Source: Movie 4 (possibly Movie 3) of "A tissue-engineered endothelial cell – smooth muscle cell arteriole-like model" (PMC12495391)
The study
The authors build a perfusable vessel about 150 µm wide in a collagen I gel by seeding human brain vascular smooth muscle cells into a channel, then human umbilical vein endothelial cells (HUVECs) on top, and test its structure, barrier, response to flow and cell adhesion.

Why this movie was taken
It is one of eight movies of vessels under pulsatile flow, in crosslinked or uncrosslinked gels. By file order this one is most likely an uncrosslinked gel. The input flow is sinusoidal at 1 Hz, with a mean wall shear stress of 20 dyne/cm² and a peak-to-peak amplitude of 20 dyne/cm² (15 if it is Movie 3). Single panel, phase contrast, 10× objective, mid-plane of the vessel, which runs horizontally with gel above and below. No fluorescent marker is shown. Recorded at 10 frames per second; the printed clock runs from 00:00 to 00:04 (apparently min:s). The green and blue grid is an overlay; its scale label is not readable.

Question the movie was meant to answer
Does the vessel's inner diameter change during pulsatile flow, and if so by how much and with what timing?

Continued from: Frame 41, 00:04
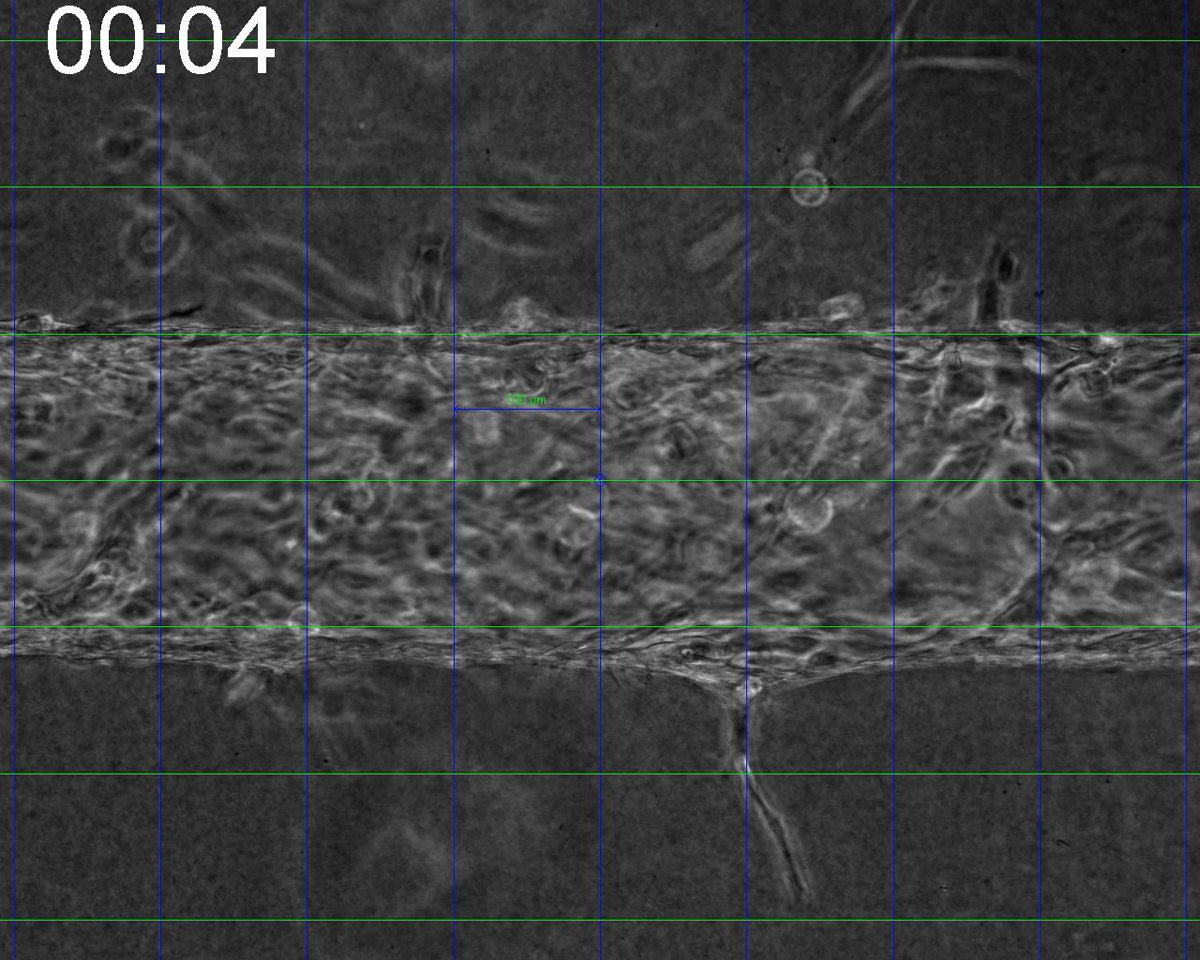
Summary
This engineered arteriole behaves mainly as a soft elastic tube. Endothelial cells should line it, with smooth muscle cells outside, although phase contrast cannot tell the layers apart. Rising pressure probably stretches the cells and collagen, which recoil as it falls. Active smooth muscle contraction is probably too slow to drive this motion: in mouse brain arterioles, strongly stimulated muscle starts to constrict after about 0.27 s and needs 0.6 s to reach a quarter of its peak (PMC9481242).

At 00:00 the vessel is already opening, about 10 µm above its narrowest. It peaks about 0.2 s into the recording, recoils to a low near 0.87 s, and repeats this each second, opening in about 0.35 s and closing in about 0.65 s. Wall-to-wall width swings between about 225 and 263 µm. The file runs to 00:10, and ten beats show no clear creep or fatigue.

Collagen shares the load: gel cells move less than the nearby wall, and the lower wall moves about twice as far as the upper. The whole construct also slides about 25 µm along its axis and back with each beat, some 20–30 ms behind the diameter. Cells over the lumen stay anchored.

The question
The movie answers the question partly. The vessel clearly changes width, by about 16–17% of its narrowest outer width, or 36–39 µm, once per second, in time with the 1 Hz flow. The same vessel swings by roughly 7, 11 and 14–15% in the three preceding sister movies, as expected if their flow amplitudes step upward. A different vessel in two of the later sister movies, about 160 µm wide and probably in crosslinked gel by file order, changes by less than 1%. That suggests gel stiffness largely sets the swing, although the vessels also differ in size and sprouting.

The inner diameter itself is uncertain because the luminal surface is hard to trace. If the wall conserves volume, its percentage change would be somewhat larger. No pressure or flow trace is shown, so the lag behind the input is unknown. Without a relaxed-muscle comparison, the contribution of muscle tone is unknown too.

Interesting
First, the vessel opens faster than it closes, repeatedly, despite a nominally sinusoidal input. In the same vessel at the smallest swing, opening and closing are nearly equal, so the asymmetry grows with amplitude. Recoil may be slowed by fluid returning to compressed collagen, the wall may yield more easily when narrow, or the pump may distort large pulses. I am fairly sure of the shape but not the cause. Recording pressure alongside faster imaging, and pulsing a cell-free channel, would separate these.

Second, cells have entered the gel, and one sprout draws the lower wall into a cone. The cone flattens by several micrometres when the vessel is widest and deepens when it is narrowest, because the wall on either side moves further than the sprout's base. That fits a process anchored in the gel and tethering the wall. It could be an invading smooth muscle cell or an endothelial sprout under tension. I am confident of the tethering geometry, less so of active pulling. Lineage labels, matrix-bead tracking, and cutting the process or inhibiting myosin would test this.

Third, many elongated structures in the edge-on wall run lengthwise. If these include smooth muscle cells, the wall may lack the circumferential muscle that limits stretch in arterioles. Confidence is low, because a mid-plane view favours lengthwise profiles. Confocal imaging of α-smooth muscle actin and VE-cadherin, then vasoconstrictor tests, would resolve it.

